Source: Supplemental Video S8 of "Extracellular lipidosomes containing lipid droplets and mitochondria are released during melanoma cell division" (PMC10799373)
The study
The authors culture FEMX-I cells, a human melanoma line derived from a lymph node metastasis, and use electron microscopy, confocal microscopy and live imaging to study their lipid droplets and the large extracellular particles containing lipid droplets, which they call extracellular lipidosomes.

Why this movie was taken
It belongs to a set of live recordings following extracellular lipidosomes once they are outside cells. Native FEMX-I cells, with no drug treatment mentioned, grow on a fibronectin-coated glass-bottom dish. Grey is phase contrast; red is LipidSpot 610, a dye for neutral lipid that accumulates in lipid droplets. It was added for 2 h before filming. Single panel, widefield, 20x objective, 37 °C and 5% CO2. The white arrow marks an extracellular lipidosome. The clock at top right is in minutes and runs from 0 to 798; with 400 frames this is about 2 min per frame. Scale bar 10 µm.

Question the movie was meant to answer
What happens over time to the arrowed extracellular lipidosome, and how do nearby cells behave in relation to it?

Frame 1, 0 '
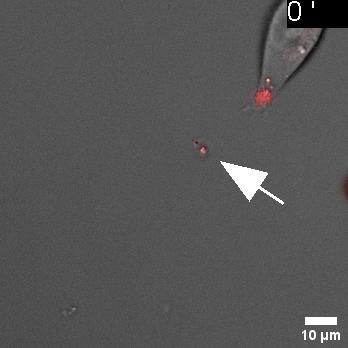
FEMX-I melanoma cells store triacylglycerol and sterol esters in lipid droplets, neutral-lipid cores under a phospholipid monolayer. In cells generally, droplets form at the ER, move along microtubules, and supply fatty acids for membranes and energy. These cells also place droplets outside themselves in large particles, the extracellular lipidosomes. Once outside, such a particle could stay stuck to the fibronectin, break up, drift off, or be picked up by a cell, and the recording tests which of these happens.

At the start, the arrowed lipidosome lies alone on the substrate, roughly 3 µm across with a small extension, and its LipidSpot signal shows it still carries neutral lipid. Some 25 µm away, an elongated cell has gathered most of its visible droplets into a cluster about 5 µm wide at its narrow end, which points toward the particle. Thin material extends from that tip, perhaps retraction fibres, which would make it the cell's rear and a plausible place to shed droplets. It could equally be a protrusion, since one frame gives no direction of travel. The particle's origin is therefore unknown. LipidSpot marks lipid, not membrane, so whether a membrane encloses the particle cannot be judged here. A second lipid-stained cell just enters the field from the side.

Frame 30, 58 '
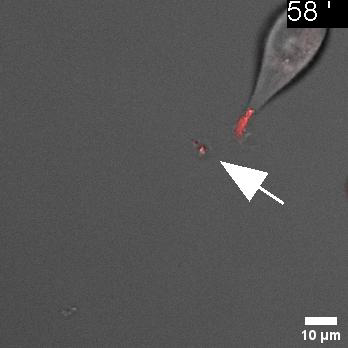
The cell is extending its droplet-laden end toward the lipidosome, so this end is protrusive, and the thin material first read as possible retraction fibres was more likely exploratory. Small ruffles flank the tip by 6', a fine filament appears by 10', and by 28' the tip has spread into a fan about 6 µm wide, roughly 6 µm from the particle, which looks like a small lamellipodium driven by actin assembly. The fan collapses by 32', and smaller sheets form again at 38–40' and 50–52' before only a remnant is left at 58'. The cell therefore probes in repeated cycles lasting several minutes, without visible contact.

The droplets move with the process: the round cluster becomes a strand about 9 µm long, now some 12 µm from the particle at its nearest end. Microtubules running into the process probably carry or align them, though squeezing into a narrow neck could also stretch the cluster.

The lipidosome stays in place and keeps its LipidSpot signal, consistent with adhesion to the fibronectin. These approaches cannot show that the cell senses it.

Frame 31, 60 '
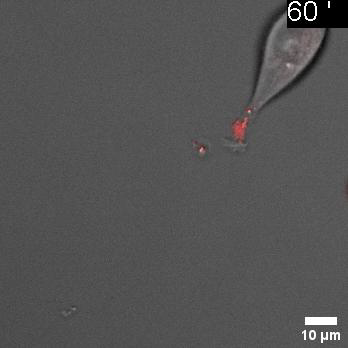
The cell resumes protrusion within a single 2 min step, so the stall noted at 58' was only a pause. A thin sheet about 7 µm wide reappears at the tip, its edge roughly 3 µm beyond the earlier remnant and its near side some 5 µm from the lipidosome. Advance on this timescale fits actin assembly pushing out a lamellipodium that grips the fibronectin, although a slight focus change may make the thin edge easier to see.

The droplets rearrange just as quickly: the strand shortens into a broader clump behind the new sheet, leaving one or a few droplets in the neck. Motor transport along microtubules could do this, but cytoplasm flowing into a widening tip would also carry and spread them.

The lipidosome stays anchored, with no contact visible and its LipidSpot signal retained. The sheet spreads partly toward the particle, but repeated extend-and-retract cycles are common in migrating cells, so this may be undirected probing.

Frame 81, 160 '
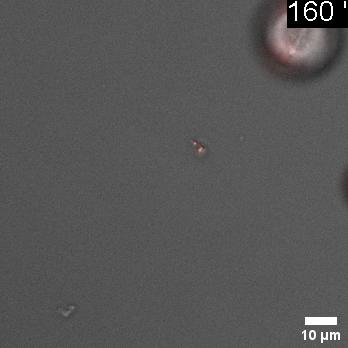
The cell keeps probing for a while, then rounds up and pulls its droplets back instead of leaving them beside the lipidosome. Small sheets and filopodia come and go at the tip until about 100'. At 90' one filopodium reaches to within about 3 µm of the particle and has gone by 92', the closest approach so far and still without visible contact.

The body then rounds while the tip stays anchored, drawing the process into a thin tether by 126' with most droplets packed in a spindle about 9 µm long. From 126' the spindle shortens to about 6 µm and slides some 17 µm along the tether by 140', at up to 2 µm per minute, before merging with the body by 144'. A fine strand, probably a retraction fibre, stays stretched behind it to the old tip. The cargo was therefore withdrawn along a fibre still held at its far end, not by recoil of a released tail. Cortical contraction drawing cytoplasm inward, or minus-end transport, could do this.

The strand is lost from view after 146', and a speck without clear LipidSpot signal marks its end from about 156'. The cell is now a ball standing out of focus. A thin bright line crosses it, too narrow to be a convincing metaphase plate; mitotic rounding is plausible, but detachment or stress could look similar.

The lipidosome stays anchored and stained, and the approach ends without uptake.

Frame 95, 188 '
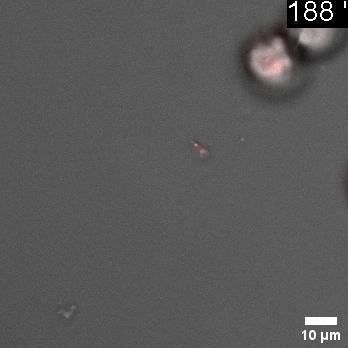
The cell was in mitosis and now divides, which settles the rounding noted at 160' as mitotic rather than detachment or stress. The ball stays round through about 180', elongates by 182', is furrowed by 184', and by 188' two daughters lie apart. This slow wait followed by division within about 10 min fits anaphase onset and then RhoA-driven contraction of an actomyosin ring. The thin bright line across the cell does not split as a chromosome plate would at anaphase. It stays almost in place, oblique to the division axis, through furrowing, and ends up beside the farther daughter. It is therefore poor evidence for either a metaphase plate or an intercellular bridge; a retraction fibre or membrane fold is possible, and abscission cannot be assumed. The nearer daughter's lobed outline is probably cortical blebbing, common during cytokinesis.

This daughter holds the clearest LipidSpot cluster; droplets had sat off-centre before division, so inheritance may be unequal, although the sister is partly hidden and out of focus.

The lipidosome remains anchored and stained, some 25 µm from the nearer daughter. The earlier withdrawal therefore probably reflects mitotic entry, not rejection of the particle.

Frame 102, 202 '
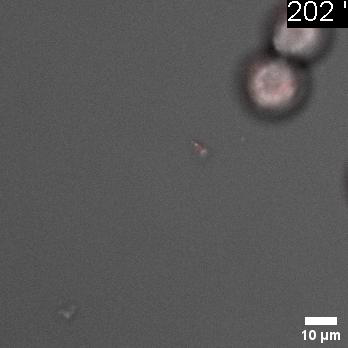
The daughters are leaving cytokinesis but have not yet spread. The nearer one loses its lobes by 190' and becomes a smooth ball, which supports the blebbing reading: cortical contractility is probably relaxing to an even tension as RhoA activity falls.

Its droplets rearrange next. The central LipidSpot cluster, still compact at 192', is displaced by 196' to the rim of a paler central zone, where fainter signal remains. A nucleus re-forming and excluding droplets would explain this, though the cell rotating or shifting in focus could look similar.

The fine line stays on the farther sister's side until about 198', so it does not show a bridge joining the two. Between 200' and 202' both shift together, the nearer by about 6 µm, and end up pressed close. So abrupt a move without protrusions suggests weakly attached cells tugged or rolled as a pair, not migration; abscission remains unresolved.

The lipidosome stays fixed and stained, still over 20 µm from the nearer daughter, so this approach does not suggest attraction.

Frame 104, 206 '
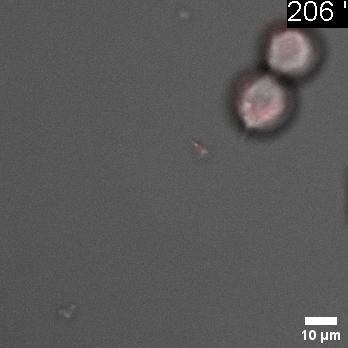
The daughter nearer the lipidosome is re-engaging the substrate, probably being hauled toward an old anchorage. At 204' it shows a short, thin projection aimed at the speck left when the mother cell withdrew its tether, and by 206' its edge has drawn into a point whose filament reaches that speck. Both daughters move about 6 µm this way in 4 min, still pressed together. In other dividing cells, retraction fibres hold adhesion sites through mitosis and guide respreading, so the strand lost from view at 160' may have survived, too thin to see. A newly made filopodium would look similar.

The cell's taper toward its sister suggests that contact or a remaining bridge is also under tension. LipidSpot-stained droplets now form an arc on the leading side, with the paler zone, perhaps the nucleus, toward the sister; polarisation or simple rotation could produce this.

The lipidosome stays fixed and stained, now about 15 µm from the cell body. The pull points to the remnant, so it need not involve the particle.

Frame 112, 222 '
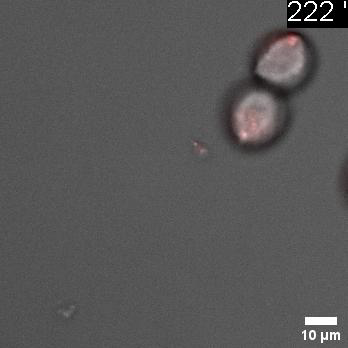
The nearer daughter has reeled itself in to its old anchorage and stopped there, which strengthens the retraction-fibre reading. Its pointed tip sharpens and the filament shortens through 208'. By 212' the tip sits about where the speck lay, and the body, having moved about 5 µm in all, then barely advances. Contraction along a fixed tether would end this way, whereas attraction to the lipidosome would predict continued approach. The cell stays round, so respreading has not begun.

Its droplets now form a central group plus a bright spot at the anchored tip, perhaps carried there as the cell polarises, though rotation could also do this.

The sister follows, still pressed close, and by 220' draws out a corner beside the contact, suggesting an early attachment there. A bright LipidSpot cluster appears at its opposite pole, so the earlier hint of unequal droplet inheritance is weakened; that pole had been partly hidden.

The lipidosome stays fixed, about 10 µm away. It looks fainter and more granular at 222', but a focus change could explain that.

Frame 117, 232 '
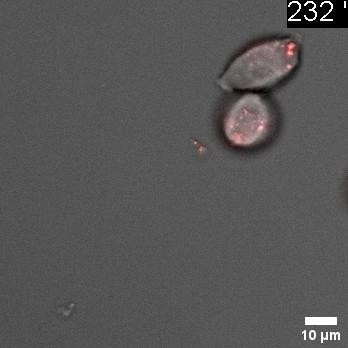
The farther daughter is respreading first, using the corner noted at 220' as its foothold. A faint protrusion flickers there at 224', then a small thin sheet pushes out at 228' and the body follows, stretching from about 17 to 28 µm by 232' and losing much of its phase halo as it flattens. This order fits Rac- and Arp2/3-driven actin assembly gripping fibronectin through new integrin adhesions, then cortical tension yielding as the cell elongates. Pale material at the opposite end hints at a second attachment, so its direction of travel is not yet set.

Its droplets gather at the end away from the sheet, unlike those that entered the mother's protrusion, so droplets need not follow the leading edge.

The nearer daughter stays round and in contact with its sister. Its anchored tip is no longer distinct, and its droplets scatter across the body, although sharper focus reveals more of them.

The lipidosome remains fixed and stained; its restored sharpness supports focus as the cause of the fainter look at 222'.

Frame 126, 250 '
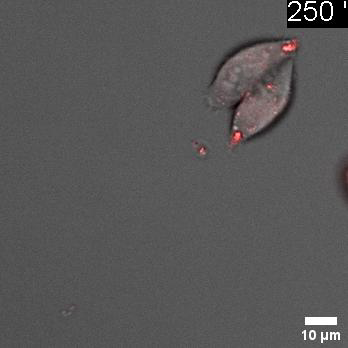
The nearer daughter now respreads too, and its droplets gather at the pole facing the lipidosome. That pole barely moves, while the opposite end widens against the sister by 236' and slides along it, stretching the cell from about 16 to 30 µm by 250'. A fixed pole fits the old anchorage still holding, with actin-driven spreading at the other end. The droplets outline a paler central zone, probably the nucleus, then most collect into a tight cluster by 244'. Dynein-driven transport toward a centrosome could do this, though cell narrowing would also crowd them.

The sister keeps its droplets at the end away from its protrusions, which reach out as thin strands by 248' and are mostly withdrawn by 250'. Both daughters thus seem to park lipid opposite their spreading end. Rounded bodies in the sister may be nucleoli or vacuoles.

The lipidosome stays fixed and stained about 9 µm from the nearer cluster. Faint LipidSpot material beyond that tip could be a fine extension or the start of shedding, but nothing has visibly detached.

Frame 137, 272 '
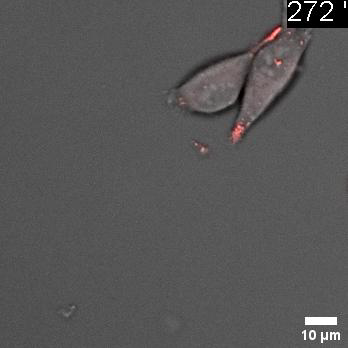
Both daughters are becoming polarised, elongated cells and beginning to move apart while still touching. The sister pushes filopodia and a small ruffled fan from its droplet-poor end, which advances about 12 µm, while its opposite end narrows into a tail. That asymmetry fits actin-driven protrusion at a front and actomyosin contraction at a rear, so its direction of travel now looks set. Its droplet cluster spreads into a strand along the tail by 264', probably drawn out as the body moves ahead, though microtubule transport could contribute.

The nearer daughter stretches to about 40 µm, chiefly away from the lipidosome, with its droplet-bearing pole almost fixed. That cluster lengthens and then loosens into granules. A pale, thin protrusion beyond it at 268' is withdrawn by 272', so this pole can still probe. The faint material noted at 250' joins the droplet strand by 258', weakening the idea of shedding.

Rounded bodies within the pale zones support re-formed nuclei with nucleoli. The lipidosome stays fixed and stained, about 8 µm from this pole, with no contact or uptake visible.

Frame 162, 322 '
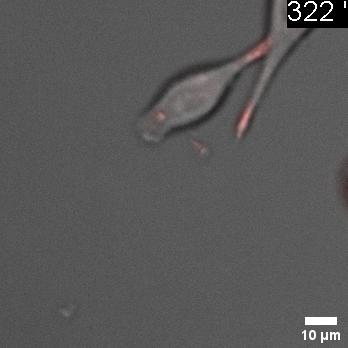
The two daughters now migrate apart, each trailing most of its visible droplets in a thinning tail. The nearer daughter's body moves off, away from the lipidosome, while its droplet-bearing pole shifts by only about 2 µm, so the pole that still probed at 268' now behaves as a rear. A process some 25 µm long is left behind, as expected when the front pulls while rear adhesions hold. Droplets first spread along this narrowing end, crowd at its tip by 296', then form a spindle about 10 µm long by 306'. Narrowing could trap them there, though microtubule transport may also contribute. Such a tail could shed a lipidosome if it snapped, but here it stays continuous.

The sister's front advances about 14 µm, sharpening and then broadening by 322', with a small droplet group behind it. Its droplet-rich tail still touches the other daughter.

The sister's flank now passes about 6 µm from the lipidosome without visible contact. The particle stays fixed and stained; its dimming accompanies general defocus, so lipid loss cannot be inferred.

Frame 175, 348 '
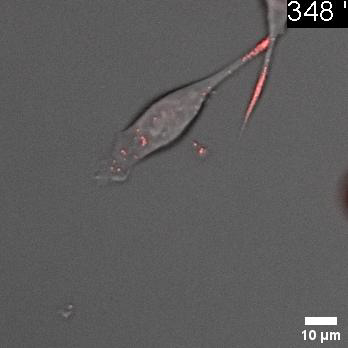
The sister migrates past the lipidosome without engaging it. Its front sends out a narrow finger by 326', then broadens by 340' into a thin, ruffled sheet that has advanced about 16 µm by 348', as expected when branched actin assembly takes over from a thin probe. The body follows, but the tail's droplet cluster stays against the other daughter, so the droplet-poor neck between them lengthens. Several droplets now lie close behind the front, so trailing lipid is not exclusive, although sharper focus reveals more of them.

The nearer daughter keeps withdrawing, and its tail droplets are being drawn back toward the body: the compact spindle becomes a strand about 17 µm long, leaving a fine, nearly droplet-free tip still anchored. Microtubule transport or cytoplasm pulled forward by the moving body could do this. Either way, it argues against imminent shedding here.

The lipidosome stays fixed, now about 4 µm from the sister's flank with no visible contact. Sharper focus resolves at least two LipidSpot-positive granules, probably separate droplets within it rather than new breakup.

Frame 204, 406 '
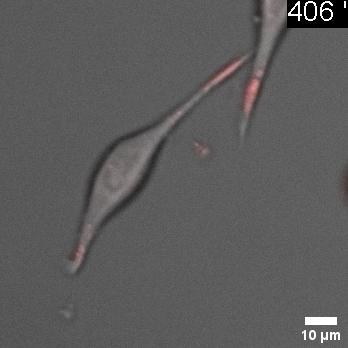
The sister steers away from the lipidosome and frees its tail without visibly shedding lipid. Its ruffled sheet first contracts and gains only about 8 µm by 376'. The front then turns sharply and extends as a narrow process at nearly 1 µm per minute until 396', slowing again by 406'. This fits loss of a broad lamellipodium, then more focused protrusion on new adhesions. Droplets behind the front collect at the bend by 386' and follow into the process, so protrusions and tails alike can carry lipid, by motors or cytoplasmic flow.

The tail separates from the other daughter by 406', with its droplet strand retained. Rear contraction probably overcame the contact.

The nearer daughter stops withdrawing: its process thickens, the droplets compact, and the tip probes again, so the rear assigned at 322' is reversible.

The lipidosome stays fixed and stained, dimming with defocus. The sister's flank is now about 10 µm away, having passed without visible contact or uptake.

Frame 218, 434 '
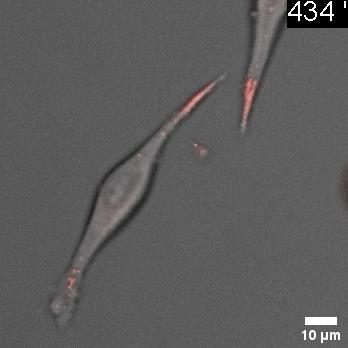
The sister's front breaks its pause with a burst of protrusion, and its freed tail then follows. The front barely moves until 424', then throws out a ruffled, thin sheet some 14 µm ahead within 6 min, which suggests fast Arp2/3-driven actin assembly gripping new fibronectin. The sheet reaches and covers an unstained speck ahead of the cell. The speck may remain as a granule in or beneath the sheet, but contact does not establish uptake, and one hit cannot show guidance.

Front droplets loosen into granules and move into the neck, mostly behind the sheet, as if crowded out of its actin-rich zone. The tail recoils about 8 µm, most of it after 430', carrying its strand along; this order fits forward traction and rear contraction pulling a weakening adhesion free. No lipid is visibly left behind.

The nearer daughter's tip briefly swells at 410', then tapers back, so its probe fails. The lipidosome stays fixed and stained, with its granules sharper as focus improves, and neither cell touches it.

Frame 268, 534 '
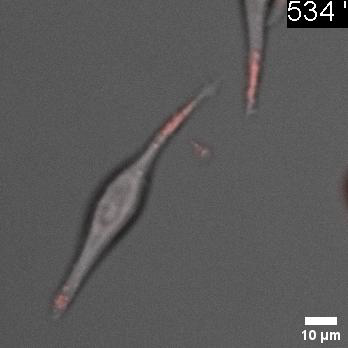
The sister has lost its migratory drive and sits stretched between two anchored ends. Its ruffled sheet is gone by 450', and the front then stays put, ending about 4 µm short of its earlier reach. Losing the lamellipodium while opposing adhesions hold would explain this stall. The speck it covered is no longer seen. At 446' a small dark body without LipidSpot signal appears within the front process, lies about 6 µm nearer the nucleus at 448', and fades from view by about 452'. This may be the speck carried inward after uptake, though a native vesicle would look similar.

Front droplets crowd into the tip as the sheet disappears, unlike when it was broad, which fits lipid entering space vacated by actin. Tail droplets briefly stretch into a thin strand by 468', then settle about 8 µm closer to the body, while the tail tip moves much less. Minus-end transport or inward cytoplasmic flow could do this. The droplet-free tip widens again by 534', so this rear can still probe.

The other daughter's tail withdraws about 6 µm after a small fan at 450', keeping its droplets. Neither cell visibly sheds lipid or touches the lipidosome, which stays fixed; its changing brightness follows focus, so lipid loss cannot be inferred.

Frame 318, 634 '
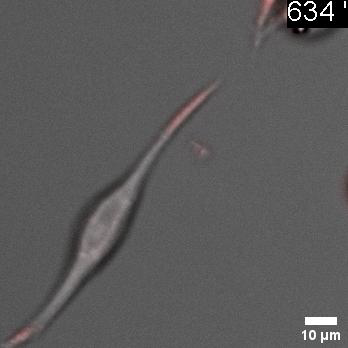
The sister regains its migratory drive, so the loss noted at 534' was only a pause. Its front advances about 6 µm by 568', holds, then moves faster after 584' and reaches the edge of the field by 600'. The nucleus follows mainly after that, shifting about 8 µm in all, while the tail tip stays put. This order fits renewed actin protrusion gripping ahead, then traction hauling the body against a rear anchorage.

Droplets move with the front, just behind its thin tip. Tail droplets, by contrast, spread toward the anchored end, lengthening the strand from about 15 to 21 µm as the tip's small fan collapses. Stretching would lengthen the strand, and outward transport could help fill the tip.

The other daughter withdraws its tail tip about 20 µm, leaving no visible lipid, probably through rear de-adhesion and contraction.

The lipidosome remains fixed and untouched; its granules brighten and dim with focus, giving no evidence of lipid loss.

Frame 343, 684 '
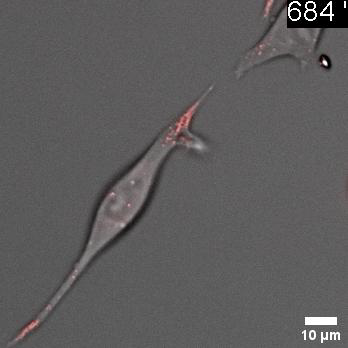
The sister reverses polarity and then makes its first visible contact with the lipidosome. Its previous front stops and thins, while its nucleus moves about 8 µm toward the former tail, which thickens. This fits traction switching ends and ends the forward drive described at 634'. The tail's droplets compact from about 21 to 13 µm by 676', probably through inward transport or cytoplasmic flow.

The contact then develops within about 4 min. The lipidosome, still alone with crisp granules at 678', is reached at 680' by a fine filament from the thickened tail's flank. By 682' the filament has widened into a thin sheet at the particle. By 684' a branch about 9 µm long with a bright, blurred tip, perhaps a ruffle raised off the substrate, covers the site, whose LipidSpot signal has almost gone. Filopodial contact followed by an actin-driven phagocytic cup or ruffle would explain this order, but the branch could merely cover or displace the particle. Dark-edged stained granules now lie in the branch's base; LipidSpot cannot tell whether they are the particle's or the cell's own. So direct an extension makes sensing more plausible, though chance contact remains possible.

The other daughter re-extends a broad, ruffled process about 10 µm toward its sister.

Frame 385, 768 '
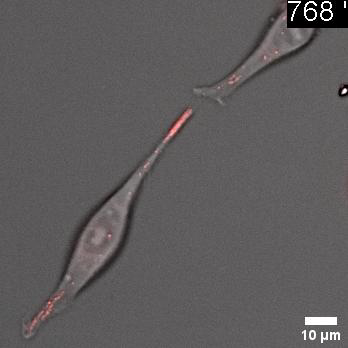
The sister has most likely engulfed the lipidosome, which fits the phagocytic reading at 684'. By 686', only 2 min after covering the particle, the side branch has withdrawn, the site is empty, and a dark, LipidSpot-positive body about 4 µm across lies within the cell's outline where the branch had joined. It moves about 7 µm toward the nucleus by 688' and another 3 µm by 690', then rests beside it, some 17 µm from the particle's old position. Its appearance at the branch and inward track favour capture over displacement or a native vacuole. Dynein transport of a phagosome would explain the movement, as for large phagosomes in macrophages (PMC5719076), though branch retraction could contribute and widefield imaging cannot exclude a particle riding on the surface. The body fades between about 700' and 710' as focus softens, and is not recognisable when the cell is sharp again by 762–768'. It may have dispersed, moved or changed contrast; degradation and release of its lipid are not shown.

The sister's tip meets the other daughter's between 700' and 712', and the two stay close or touching until 746'. The sister's nucleus, having moved about 8 µm toward the contact, turns back only after about 730' and travels roughly 20 µm away by 768', as the opposite end spreads and the contacting end retracts with its droplets. This could be a delayed contact inhibition of locomotion, though these cells also reverse without contact.

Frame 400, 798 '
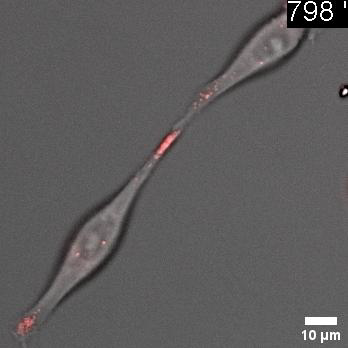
The other daughter now pursues its sister and re-establishes contact. Its small fan probes with filopodia at 772', shrinks by 778', then becomes a narrow process that reaches the sister's tip by about 792', having advanced some 12 µm, with its nucleus following by about 8 µm. Focused actin protrusion followed by traction on the body would explain this. Contact holds through 798' without visible recoil, so the contact inhibition suggested at 768' is not a consistent response here.

The sister's departure slows: its nucleus shifts only about 2 µm. Its leading-end droplets compact from a strand into a tip cluster as the sheet is lost, while its trailing spindle is drawn about 7 µm inward. No lipid transfer across the contact is visible.

The lipidosome does not reappear, and the dark body seen earlier is not recognisable although the cell is in sharp focus. Two small LipidSpot spots near the sister's nucleus resemble spots already there before it touched the particle, so they are probably native droplets. Engulfment remains the likeliest outcome after over 11 h of anchorage, but digestion is undemonstrated.

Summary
FEMX-I melanoma cells move using actin protrusions and adhesion to fibronectin, and carry clusters of LipidSpot-stained droplets into their tapered ends. A cell probes toward the anchored lipidosome in repeated cycles until about 100', one filopodium reaching within about 3 µm at 90', then rounds and slides its droplets back along an anchored fibre by 144'. It divides at 182–188', and the daughters respread from about 224' and 236'. The farther daughter, the sister, passes within about 4 µm of the particle at 348' without visible contact, then frees its tail by 406'. Its front protrudes in bursts, stalls and resumes, with droplets repeatedly compacting or stretching at both ends, probably through microtubule transport, cytoplasmic flow and cell shape. After reversing, the sister touches the lipidosome with a filament at 680' and covers it by 684'. By 686' the branch has withdrawn, the site is empty, and a dark, stained body lies where the branch joined, then moves beside the nucleus by 690'. The daughters meet tip to tip from about 700–712' to 746', separate, and touch again by about 792', with no visible lipid transfer. Neither daughter visibly sheds a droplet cluster.

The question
The movie answers this largely. The arrowed lipidosome stays anchored and stained from 0' to 682', over 11 h, its brightness following focus, while cells approach and leave. The sister then reaches, covers and removes it within about 6 min. The dark, stained body of similar size that appears at the branch base and travels to the nucleus makes engulfment the likeliest outcome. Contact and removal are clear; internalisation is strongly suggested but not proven, because widefield imaging cannot place the particle inside the cell and LipidSpot labels the cell's own droplets too. The body fades by about 710' and is not recognisable in sharp frames from 762'. Digestion, use of its lipid and the particle's origin are not shown.

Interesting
The sister passes the lipidosome at 348' but sends a filament straight to it at 680'. Cells may sense such particles only in some states. The sister also covers an unstained speck at 430', which is not seen again, and a small dark body then moves inward at 446–448', so any uptake may not depend on lipid. Confidence is low, from single events; compare branch angles toward lipidosomes, lipid-free beads and empty substrate, with uptake confirmed by separately labelled particles and confocal imaging.

Droplets gather in tapered ends whether these lead or trail, and crowd into the sister's front as its sheet collapses by 450'. Actin-rich sheets may exclude droplets while microtubules deliver them to tips. The pattern is repeated, so I am fairly confident of it, but not of the mechanism; image actin, microtubules and droplets together, with nocodazole or Arp2/3 inhibition.

After division, the nearer daughter draws toward the mother's old anchorage (204–212') and later respreads with that pole fixed. A surviving retraction fibre may preserve adhesion memory, as retraction fibres do in other dividing cells (PMC7614879). Confidence is moderate; label membrane and integrin, then cut the fibre by laser.

